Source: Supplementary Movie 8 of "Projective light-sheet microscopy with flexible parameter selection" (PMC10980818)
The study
The authors develop "props", a light-sheet method that optically projects a chosen slab of a sample into one camera image, with adjustable thickness, depth and viewing angle. Here it runs on an oblique plane microscope (OPMprops).

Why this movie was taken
To try functional imaging at two depths. A zebrafish larva carries Tg(elavl3:soma-GCaMP7f), a calcium sensor targeted to neuronal cell bodies (brighter when calcium rises). The methods say 4-aminopyridine (800 µM) was added to induce neuronal activity. Two slabs, each a 4.2 µm projection, lie 40 µm apart axially; imaging speed 10 Hz. Top row: overlay, slab 1, slab 2. Labels give slab 1 green and slab 2 magenta, but the overlay colours look swapped relative to the grey panels. Bottom left: schematic, not data. Later, two lower panels show each slab after static background subtraction, with colour coding time (0-25 s), not depth. Scale bars 50 µm. Follow the printed clock: the last frame reads 2.1 s, so it probably restarts. Larval age and orientation are not stated.

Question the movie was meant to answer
What calcium signals can be seen at each of the two depths, where and when?

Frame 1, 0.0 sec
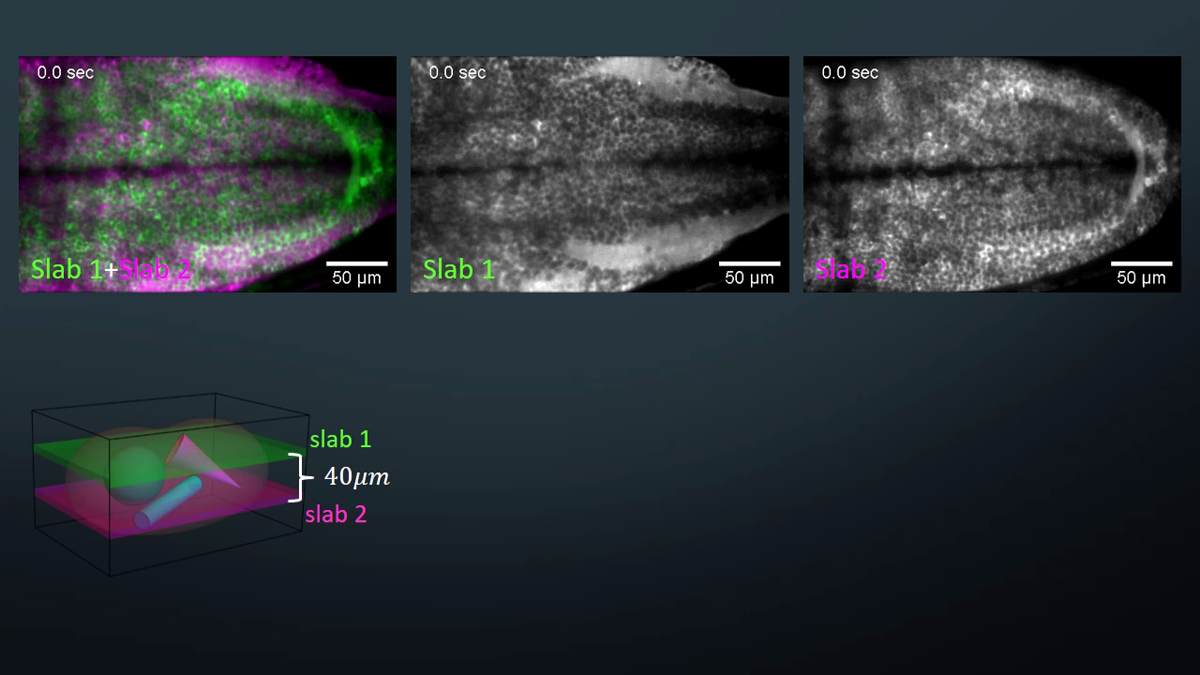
The brain of a zebrafish larva is shown here at two depths 40 µm apart, with its left and right halves mirrored across a dark midline that contains few labelled cell bodies. The elavl3 promoter drives expression in most differentiated neurons, and GCaMP7f is held mainly in their somata. When a neuron fires, voltage-gated channels admit calcium, GCaMP7f binds it and brightens, then dims as pumps and buffers clear the calcium, quickly after a brief burst and more slowly after a large load. Sampling at 10 Hz can follow these transients but not single spikes. 4-Aminopyridine blocks voltage-gated potassium channels, which slows repolarization and boosts transmitter release, so circuits elsewhere become hyperexcitable and often fire in synchronous bursts. The experiment asks whether activity appears at each depth, and whether it is shared.

At this moment both slabs hold densely packed neurons, many seen as small rings because the indicator sits mainly in cytoplasm around a darker nucleus. Slab 2 cuts a rounded end of the tissue, where bright bands of somata along both sides lead into a smooth strap that crosses the midline and resembles a commissure. Slab 1 has smooth, bright flanks that do not resolve into cells and may be neuropil or non-neuronal tissue. Some somata are brighter than neighbours, but one frame cannot separate high calcium from high expression. The tapering shape suggests hindbrain, though orientation is not stated.

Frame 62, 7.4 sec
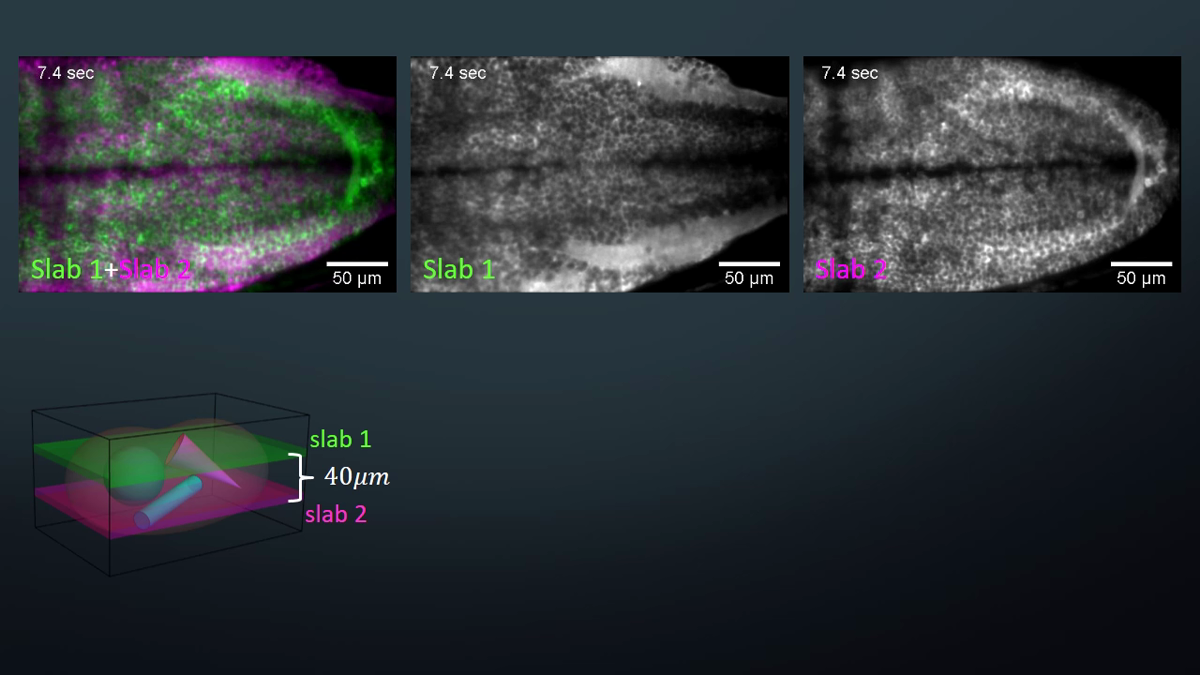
One neuron in slab 2 fires abruptly while scattered others are active around it. Its soma, just inside the bright rim on one side of the rounded end, is at rest at 4.4 s, rises within about one displayed interval by 4.6 s, is brightest near 4.9 s, and has lost about half of that signal by 7.4 s. Appearing and fading in place fits calcium entry during a short burst, followed by clearance over seconds; a moving cell or uneven expression would not explain it. Its immediate neighbours do not brighten with it.

The surrounding population is not silent. Several slab 2 somata in the opposite half brighten weakly against high resting fluorescence during the same seconds. In slab 1, one bright soma beside the midline dims smoothly from the start and is near rest by 7.4 s, as expected if it had fired just before the recording began, while a nearby soma brightens at about 4.9 s. Hyperexcitability under 4-aminopyridine has therefore not appeared here as a synchronous burst: activity is sparse and staggered, and the stable ring pattern and bright flanks mostly report resting indicator signal.

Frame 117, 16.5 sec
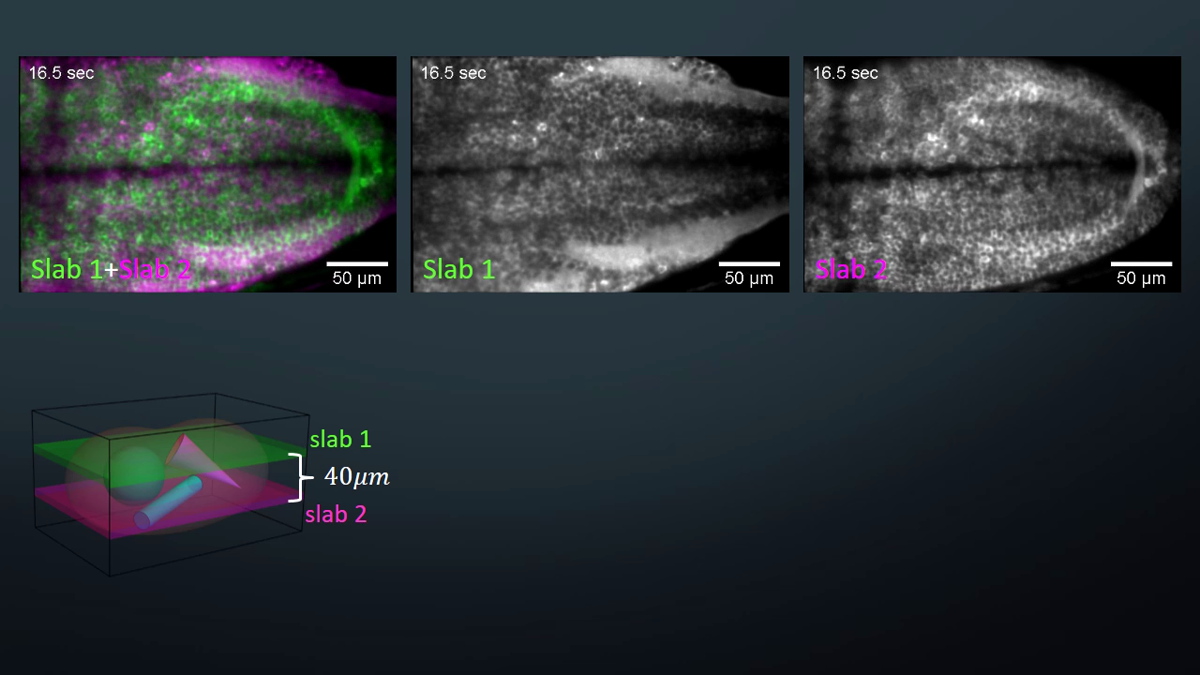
Neurons at both depths become active together at about 16.0 s, in both halves of the brain. The preceding seconds are not wholly quiet: a lateral cluster in one half of slab 2 brightens at about 12.5 to 13.3 s, and one of its somata steps up at 15.3 s. Then, by 16.0 s, slab 2 somata light up near the midline and laterally on both sides, and slab 1 somata join beside the midline and out toward the flanks. By 16.5 s one half of slab 2 dominates in brightness through a compact group near the midline, although active cells remain in the other half at both depths.

This shared onset fits a burst recruiting connected neurons through common input or recurrent excitation. With potassium channels blocked, longer spikes and stronger transmitter release probably let excitation spread, although many neighbours stay near baseline. This sampling cannot show which depth led.

The tissue also begins to move at about 15.8 s, so some cells may have shifted into these thin slabs. That could accompany a seizure-like twitch, but movement alone poorly explains such selective brightening of single somata at both depths.

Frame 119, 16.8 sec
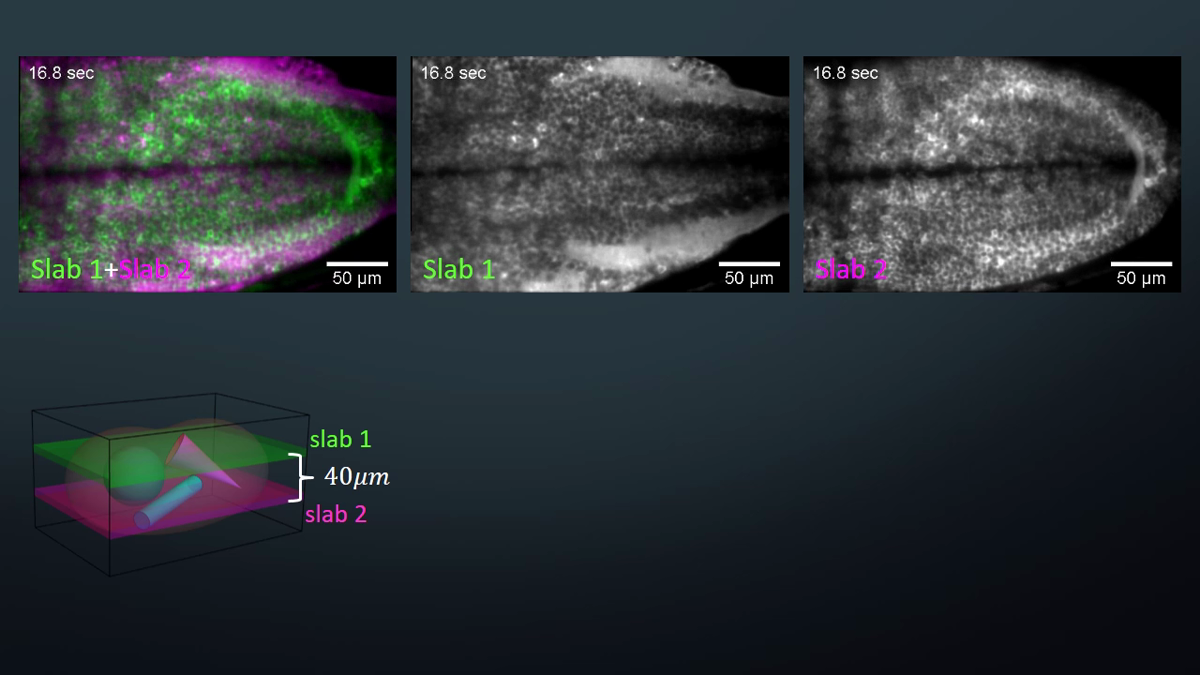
The larva appears to twitch during the burst, and neurons go on gaining calcium through it. Slab 1 is displaced and tilted at 16.6 s, with its flanks cut to a different outline, and by 16.8 s flanks and midline nearly regain their earlier positions. This is the largest excursion of a movement that began nearly a second earlier. So brief a jerk and return fits muscle contraction better than slow drift. Hindbrain motor circuits may have driven it, but 4-aminopyridine can also boost release at neuromuscular junctions, and these frames cannot establish cause.

The active neurons outlast the movement. Beside the midline in slab 1, one soma is brighter at 16.8 s than at 16.5 s, while a neighbour that stood out at 16.5 s is already dimming, so cells within one small group differ in timing. Slab 2's compact group on the same side reaches its peak at about 16.8 s. Because these signals persist after the tissue returns, calcium elevation explains them better than cells passing through the slabs. Scattered somata in the opposite half are active at both depths too, but form no group as bright.

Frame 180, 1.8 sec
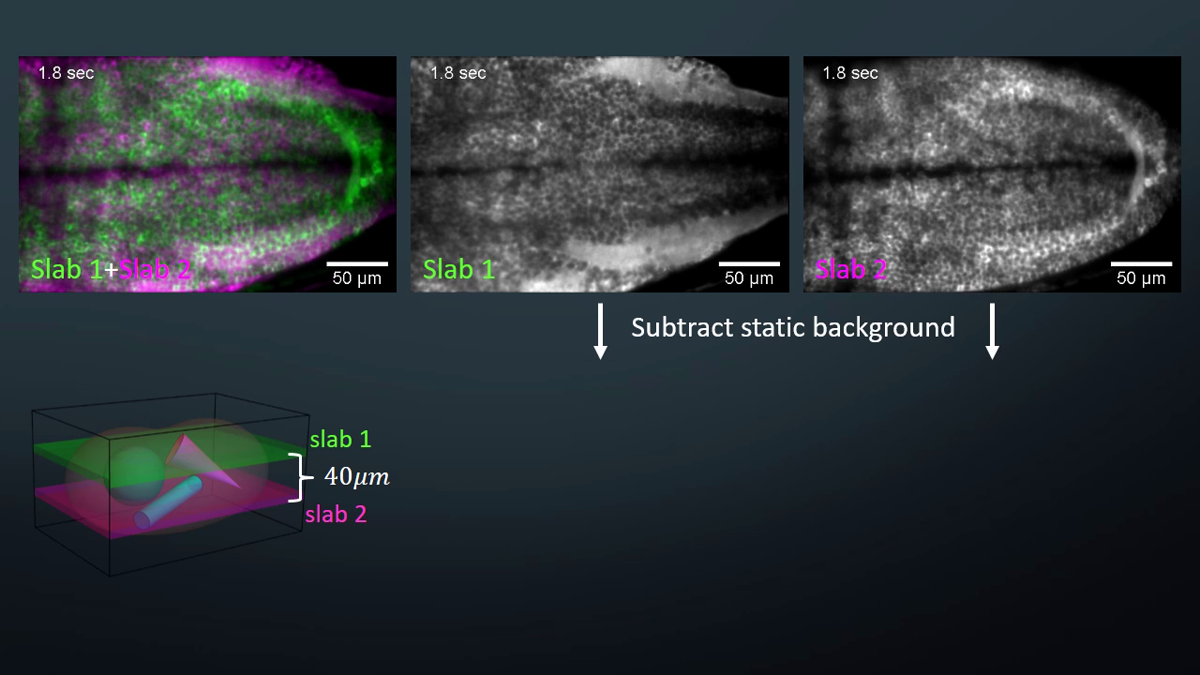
The burst subsides as calcium is cleared from the recruited neurons at both depths, and a second, smaller shared burst then follows. Slab 2's compact group and the slab 1 soma beside the midline fall to about half their peak by 19.4 to 19.7 s and keep dimming until 24 s. An isolated soma near the rim took similarly long to halve earlier, so this slow fall need not mean prolonged firing; a large calcium load or slow unbinding from the indicator would do.

Single neurons fire meanwhile. In the other half of slab 2 a lateral soma is bright at about 21.5 to 22.5 s, and a soma toward the rounded end switches on at about 22.9 s and stays bright.

At about 24.2 s roughly two dozen somata step up together within one displayed interval: part of the compact group, a soma near the midline and another at the rounded end in slab 2, and the same midline-side soma in slab 1. Recurrence at both depths suggests a connected, hyperexcitable network.

The clock then restarts, so the even pattern at 1.8 s is probably the opening replayed, not later recovery. Subtracting the static background should isolate changing calcium from resting signal, although tissue movement would also leave a residue.

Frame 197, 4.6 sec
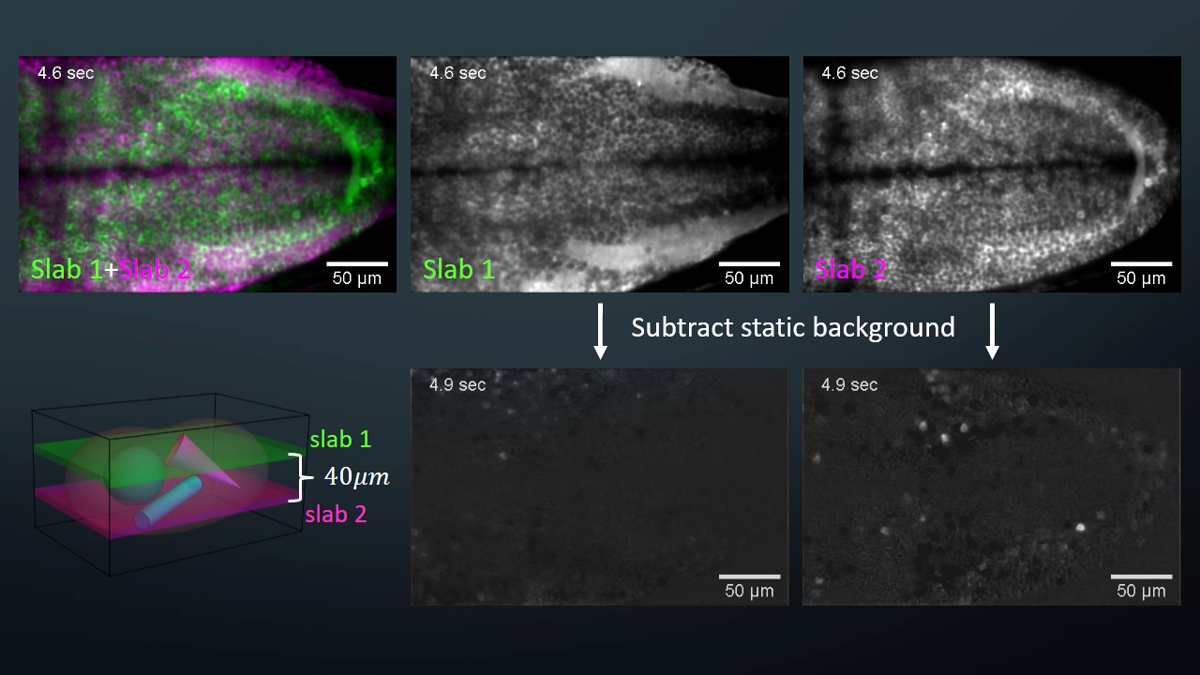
Neurons in slab 2 are firing in a sparse, scattered pattern during the replayed opening seconds, and slab 1 is quieter. With resting GCaMP7f signal subtracted, slab 2 shows a small group of somata in one half by 4.4 s. By 4.9 s a soma just inside the rim of the opposite half has become the brightest, having been inconspicuous half a second earlier. It is the neuron seen earlier firing on its own against the resting fluorescence, and the subtraction shows that it was one of several active cells.

Slab 1 has only a few spots, including one near its lateral edge at 3.9 s that has faded by 4.9 s, when several different somata appear in the other half. These staggered onsets suggest small groups or single cells firing independently, without a shared burst. The panels fade in until about 4.4 s, so earlier brightening cannot be timed. Faint outlines along slab 2's rim may be residue from slight movement.

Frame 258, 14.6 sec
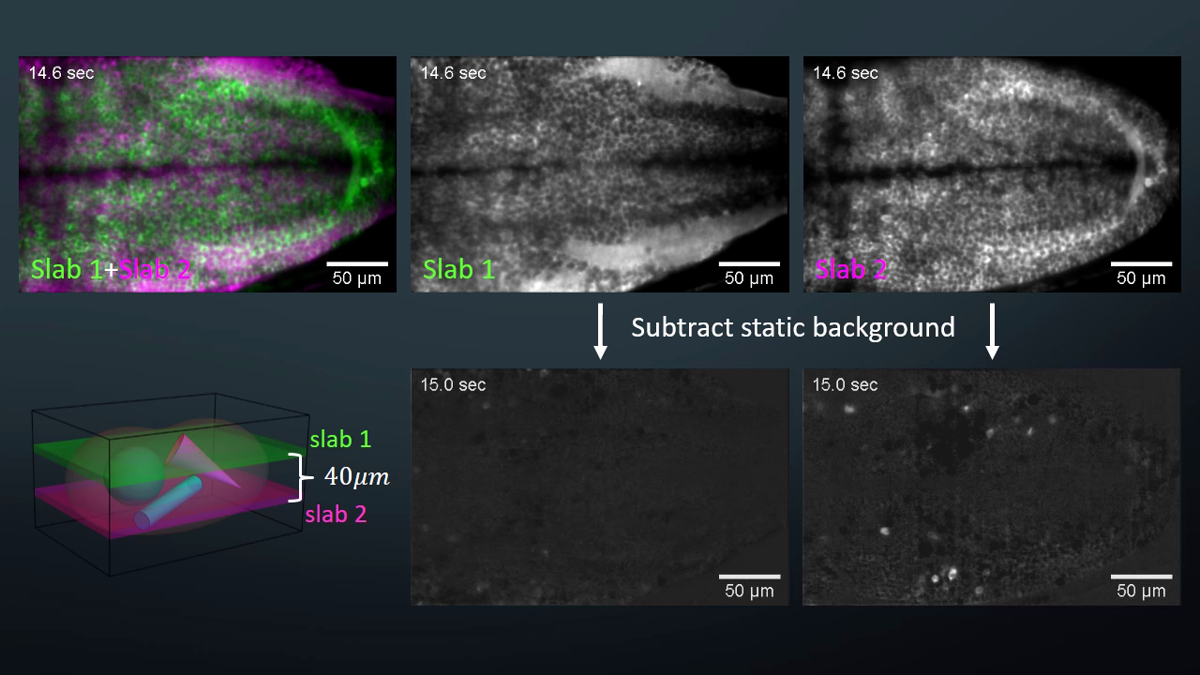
Neurons in slab 2 take turns in two groups, one in each half of the brain, and the balance shifts from one half toward the other over several seconds. The group active at 4.9 s weakens by 8.2 s but flares again with additional lateral cells at 9.4 s. The opposite lateral cluster is faint at 6.6 s, bright at 9.4 s, and strongest at about 13 s, before shrinking to a few somata by 15.0 s, while the first group falls to a few cells. The soma inside the rim dims gradually and is weak by 9.9 s.

The two groups sit at similar levels along the body axis. They could be alternately active, perhaps through crossed inhibition, but both are bright at 9.4 and 11.3 s, so independent local bursts are equally plausible. 4-Aminopyridine probably prolongs firing within each group.

At about 10.7 to 11.0 s a small movement marks both slabs with texture, and a few somata at each depth brighten with it, a weak shared event. Slab 1 otherwise shows scattered somata, mostly toward its lateral edges. The dark patches need not mean inhibition, because cells below the subtracted reference look dark.

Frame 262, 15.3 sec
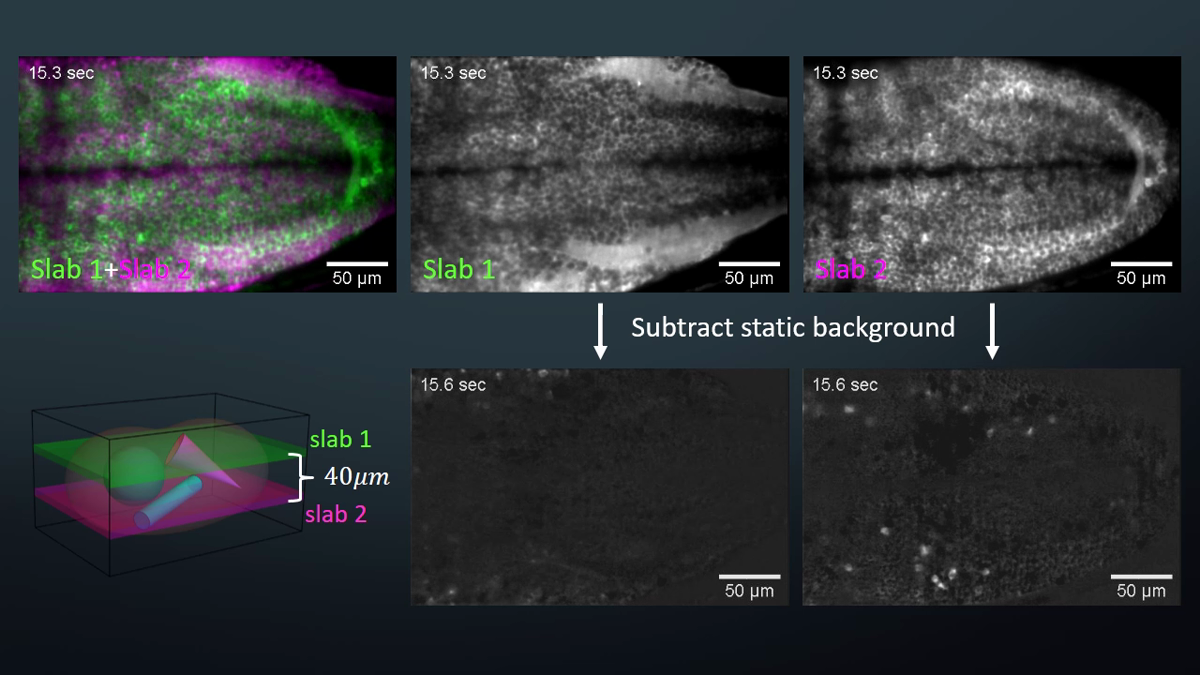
Neurons in one half of slab 2 are recruited in quick succession, adding to a few cells that were already active. Through 15.1 s that half has three prominent active somata, one nearer the midline and two more lateral. By 15.3 s another soma between them lights up, with weaker neighbours, and by 15.5 s a further cell brightens against the lateral pair. The first of these also brightens without background subtraction, and in place, so calcium entry explains it better than movement.

Onset within about 0.2 s fits a sudden burst of spikes. The closeness of the recruits suggests local excitation or shared input, probably boosted by 4-aminopyridine, but firing could coincide by chance.

In the opposite half, several somata stay bright with little change, so their calcium is sustained and recruitment is local. Slab 1 gains at most faint spots at its lateral edge. Slab 2 recruitment therefore starts before the burst seen at both depths by 16.5 s, though these cells need not have triggered it.

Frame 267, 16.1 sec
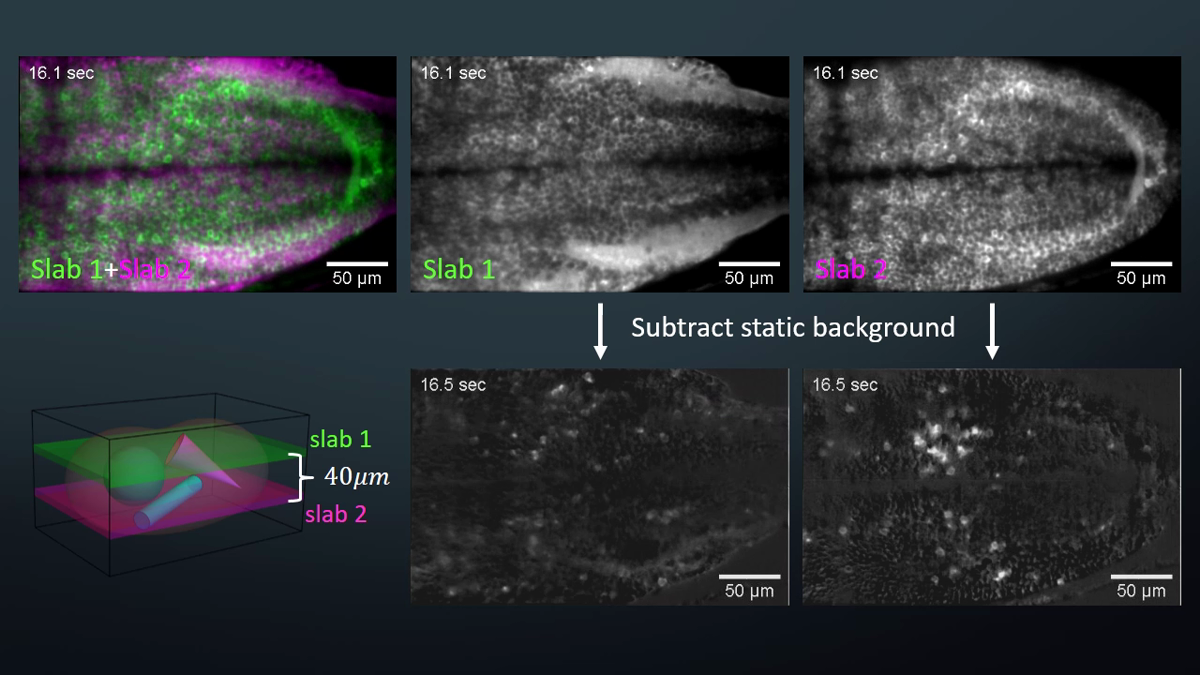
Slab 2 neurons now join a burst that starts in both halves of the brain within about 0.2-0.4 s, then becomes strongest in one. After scattered activity at 15.6 s, somata stand out near the midline by 15.8 s, and small groups are bright in both halves by 16.0 s. By 16.5 s a compact group dominates the half opposite the recruits seen just before, although scattered somata stay bright in the other half. These neurons occupy the earlier dark patch, so it was probably cells awaiting activity below a reference that included this burst, rather than inhibited cells.

Slab 1 somata appear by 16.0 s, in both halves and toward the lateral edges, with no group as compact as slab 2's. The spread fits shared input or recurrent excitation under 4-aminopyridine, with some neurons joining later or accumulating calcium.

Textured residue in slab 2 shows tissue movement by 15.8 s, so the twitch begins almost with the burst. Slab 1 lacks it then, perhaps because the slabs are captured sequentially, so slab 2's apparent lead is uncertain.

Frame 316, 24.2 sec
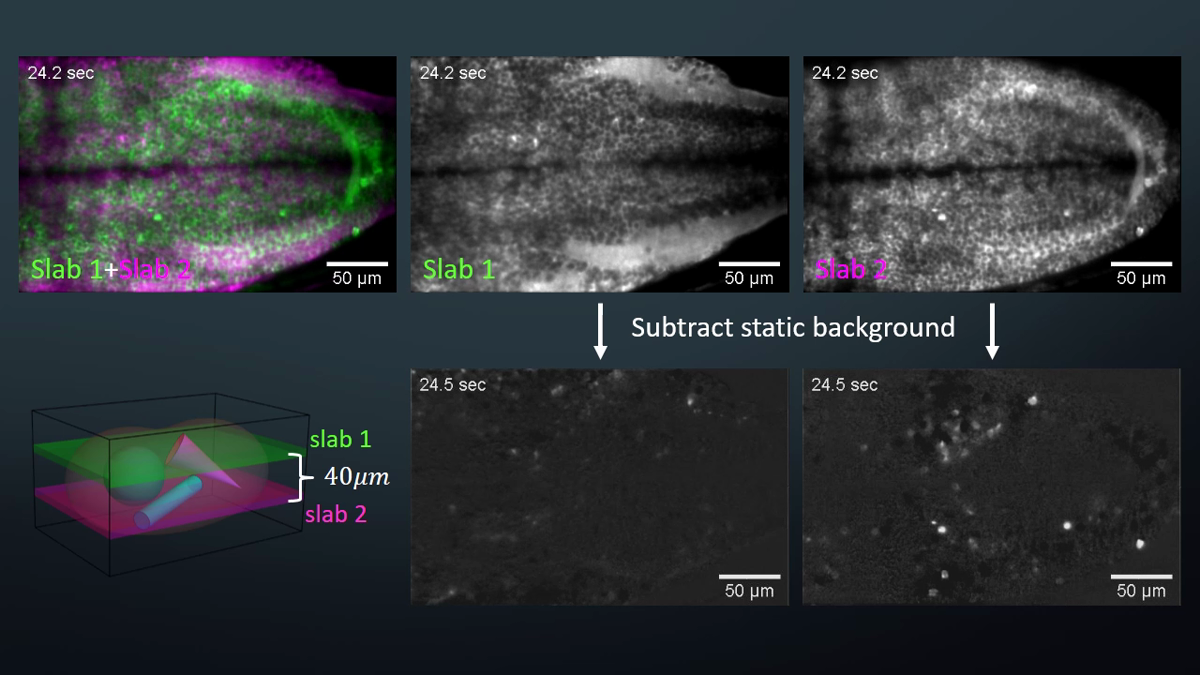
Neurons at both depths clear the calcium from their burst over several seconds, then fire a second shared burst at about 24 s. Slab 2's compact group is still bright at 17.8 s, with a row of somata running out from it toward the flank, falls to about half its peak by 19.4 s, and is faint by 22 s. An isolated slab 2 soma near the rim also took about 2.5 s to halve, so the slow fall may reflect calcium clearance and the indicator rather than continued firing.

A soma in the opposite half flares at about 21 to 22 s, and another, nearer the rounded end, switches on shortly before 23 s. Then, within one displayed interval just before 24 s, the group, its row, and isolated somata in the other half of slab 2 brighten together, and slab 1 somata join, including the one beside the midline that took part in the first burst. Only weak, brief texture accompanies this, so recruitment does not need movement to explain it. Recurrence in one place and at both depths suggests a connected, hyperexcitable circuit.

Between the bursts, slab 1 keeps some activity near its lateral edges. One slab 2 soma lateral to the group stays bright through every view from about 18 s, so it probably keeps firing.

